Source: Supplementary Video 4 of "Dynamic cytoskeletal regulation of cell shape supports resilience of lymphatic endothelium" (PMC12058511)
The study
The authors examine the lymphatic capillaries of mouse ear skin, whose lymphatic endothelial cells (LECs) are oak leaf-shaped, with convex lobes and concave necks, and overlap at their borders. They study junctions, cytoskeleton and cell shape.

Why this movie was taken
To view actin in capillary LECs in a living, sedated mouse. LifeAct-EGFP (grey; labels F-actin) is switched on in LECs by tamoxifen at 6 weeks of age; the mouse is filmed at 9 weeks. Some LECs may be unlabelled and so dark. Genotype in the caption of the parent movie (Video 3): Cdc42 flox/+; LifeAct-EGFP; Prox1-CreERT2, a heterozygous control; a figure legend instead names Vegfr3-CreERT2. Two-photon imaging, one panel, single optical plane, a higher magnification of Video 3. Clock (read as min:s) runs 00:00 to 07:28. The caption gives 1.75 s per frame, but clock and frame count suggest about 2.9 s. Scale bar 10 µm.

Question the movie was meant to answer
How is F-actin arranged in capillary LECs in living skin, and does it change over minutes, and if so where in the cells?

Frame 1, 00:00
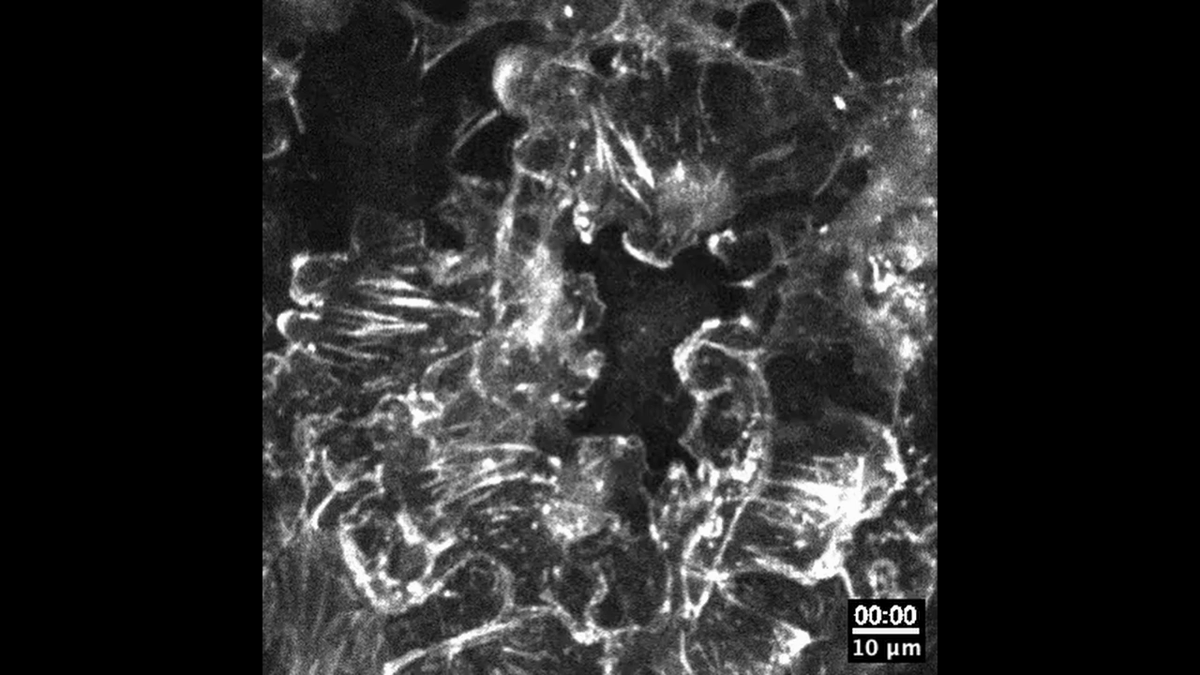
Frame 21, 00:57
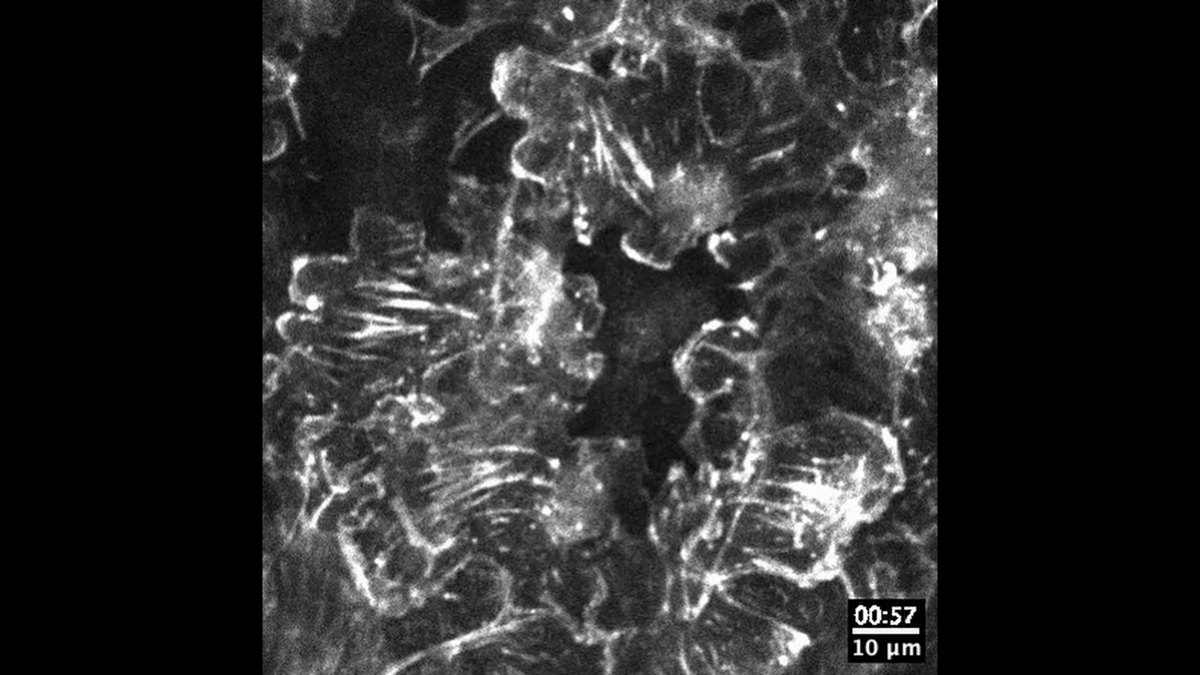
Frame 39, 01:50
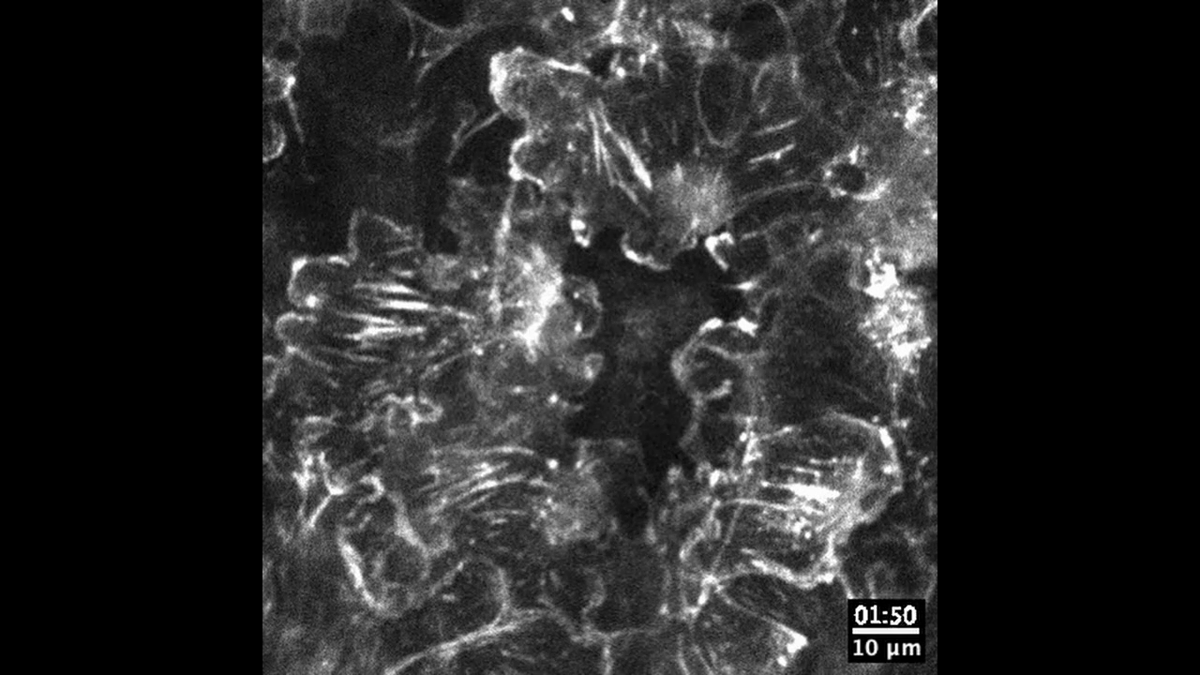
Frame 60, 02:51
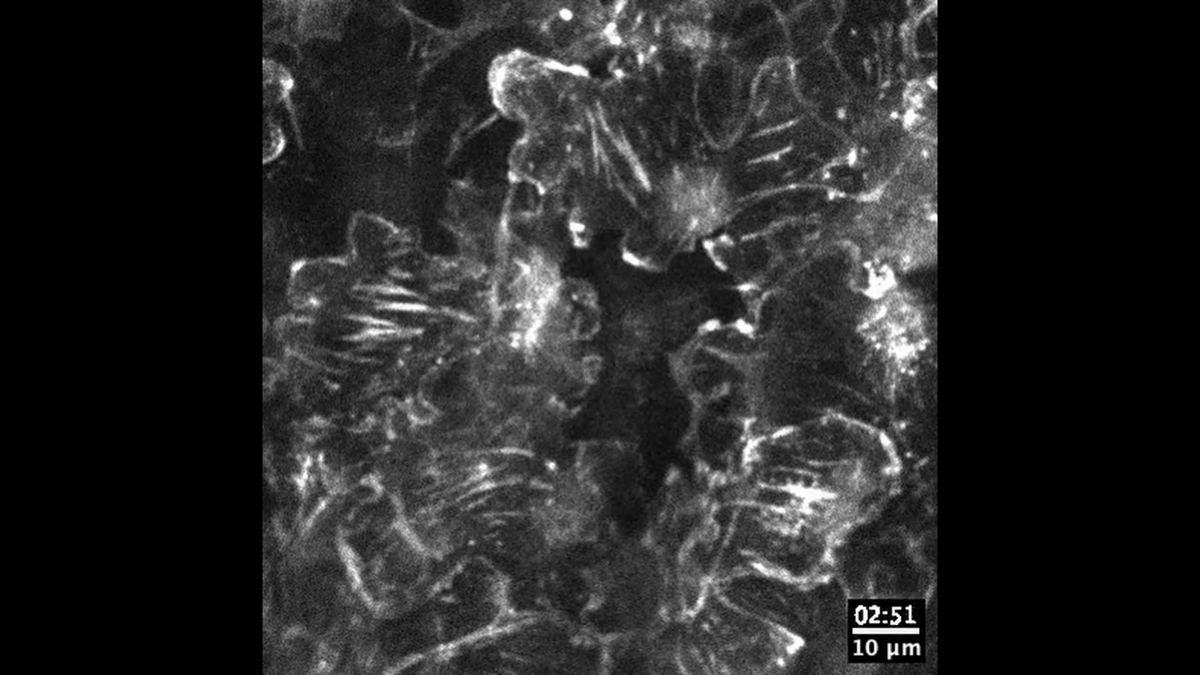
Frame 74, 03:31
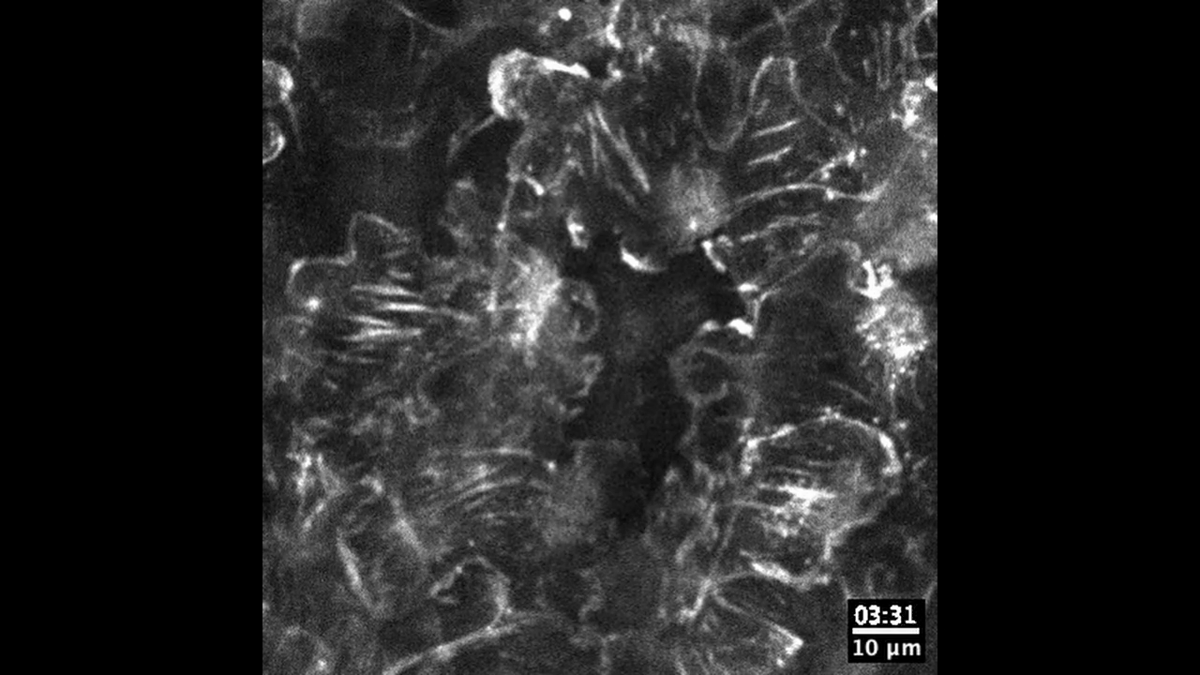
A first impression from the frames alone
One slow actin-rich extension at a free-looking lobe edge, kept for minutes instead of cycling. Seen: a hook-shaped tuft sends a bright limb about 2 µm along or out from the lobe edge between 00:00 and about 01:10, then holds. It survives the focus change just after 04:59, and from about 05:30 its signal gathers at the end. Known: endothelial cells can send Arp2/3-driven lamellipodia over or under a neighbour at junctions. Inference: the LEC may be placing a small overlap on the unlabelled neighbour and keeping it, which would be a unit step in adjusting lobe overlap in living skin. The parent movie's caption reports ruffling at such edges, so the new element is extend-and-hold behaviour.

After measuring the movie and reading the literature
Actin brightens along one lobe edge and stays
At one lobe edge in a lymph vessel of a living mouse, actin builds up over about a minute along a border that was already faintly visible and remains until filming ends, but a single optical plane cannot tell whether the cell really reached over its neighbour.

Capillary lymphatic endothelial cells in ear skin carry F-actin at their convex lobes. The first reader saw one lobe, next to a dark and probably unlabelled cell, seem to push out an actin-rich limb in the first 70 seconds and keep it. The decisive test, a z-stack with the neighbour labelled, cannot be run, and this is one limb in one mouse. 

The brightening is real in the pixels. After local registration the distal limb rises from 50 to 142 grey levels by frames 25-29 and never returns to its starting level. Its bright end moves from 2.9 to 5.2 µm along the edge and stays at 4.9-5.5 µm. 

The description needs correcting. A faint limb of almost the same length is present in the first frame, so most of the change is brightening along an existing border. The edge also shifts outward 0.34-0.56 µm on three of three lines, while landmarks of the same lobe move outward 0.16 µm or less. That is near resolution, and a nearby arc's centroid shifts 0.36 µm too. 'Holding' includes partial dimming, late tip rounding and fading of the hook head. 

Is it focus? The surroundings of frame 1 correlate only 0.86 with frame 28. At the refocus near 05:00 the limb's peak is unchanged, though its distal box dims from 150 to 126; this supports its later presence but not the first minute, because the frame-1 plane is not revisited. Width gives no verdict: one line narrows, two widen. Losses outnumber gains in the field, 71 to 31. A collecting vessel shows almost no two-fold change. I favour local actin build-up on an existing border, about 60%, with depth about 25%. 

Nor is the limb clearly unusual. It is the only kept gain on the 92 µm perimeter, but 12 of 31 gains in the whole field were kept. 

The paper already reports subminute actin remodelling at lobe borders, plots the same kind of gain on a different lobe in Fig. 3g, and draws lamellipodia-like overlap extension as its model. The authors told referees that they saw no visible border changes in these films. In other endothelium, junction-based lamellipodia cycle with a median of 6 minutes, and intermittent ones span 1-5 µm in about 5 minutes. Six minutes of persistence cannot be separated from one ordinary cycle. This is a modest example of known behaviour.

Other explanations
(1) Focus drift or tilt brings an existing limb, or a slanted border, into the plane: about 0.25. For: progressive change of surroundings from frame 1; faint edge already present; 31 gain and 71 loss blobs by frames 25-29; a slanted border would also shift sideways with depth; narrowing on 1 of 3 lines. Against: limb peak survives the refocus, no consistent narrowing, landmarks steady. But the refocus returns to a plane most like frames 50-100, not frame 1, so the first minute stays untested. 
(2) True extension of a small overlap over or under an unlabelled neighbour that is then kept: about 0.12. For: outward shift on 3 of 3 lines relative to landmarks. Against: size near resolution; late shift comes with tip rounding; neighbour invisible; authors state no visible border changes in these films. 
(3) Registration, averaging or display alone: about 0.03. Excluded as full cause by landmark shifts of 0.16 µm or less outward, opposite change at a nearby edge, and near-stable dark (39 -> 42) and fringe (121 -> 130) levels.

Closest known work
Nearest: PMC12058511 (source; passages and figures opened): same kind of border actin gain in the same film on another lobe, plus the overlap-extension model; left as new is only this one limb and its roughly 6 min persistence. PMC6119192 (passages opened): zebrafish junction-based lamellipodia, F-actin and VE-cadherin oscillations of median 6 min; developing blood vessel. PMC7815704 (passages opened): JAIL, 1-5 µm within about 5 min, cultured endothelium. PMC4320108 (passages opened): local lamellipodia in HUVEC, with withdrawals of 5 min or more counted, so slow withdrawal is already described. PMC5738342 and PMC7411154 (abstract openings only). No other intravital lymphatic LifeAct study appeared in four searches.

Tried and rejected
First perimeter trace by global threshold ran along the crop border; discarded, replaced by a hand-drawn 92 µm perimeter. There, gain over 60 levels by frames 25-29 covers 3.9 µm; later windows gain 0-2.7 µm, and retention was not scored for them. Whole-field scan: 12 of 31 gained blobs kept, which speaks against this limb being unique, though depth drift may explain many. Plane matching could not recover the frame-1 plane. Width test: one line narrows and two widen, so no clear verdict on focus. Landmark test: same-lobe points steady, but the nearby arc's centroid shifts 0.36 µm in the same direction by frame 25 as its signal redistributes, so such a shift is not unique to the limb. A fixed grey-34 contour shifted about 0.8 µm, but blur from a brighter source biases it. Video 1 outline test: most frames are duplicates; 55-56% of gained area held at the longer lags and 86% at a 3-frame lag; one threshold, no control, not used. First frame-to-frame registration disagreed with direct registration by several px; replaced.

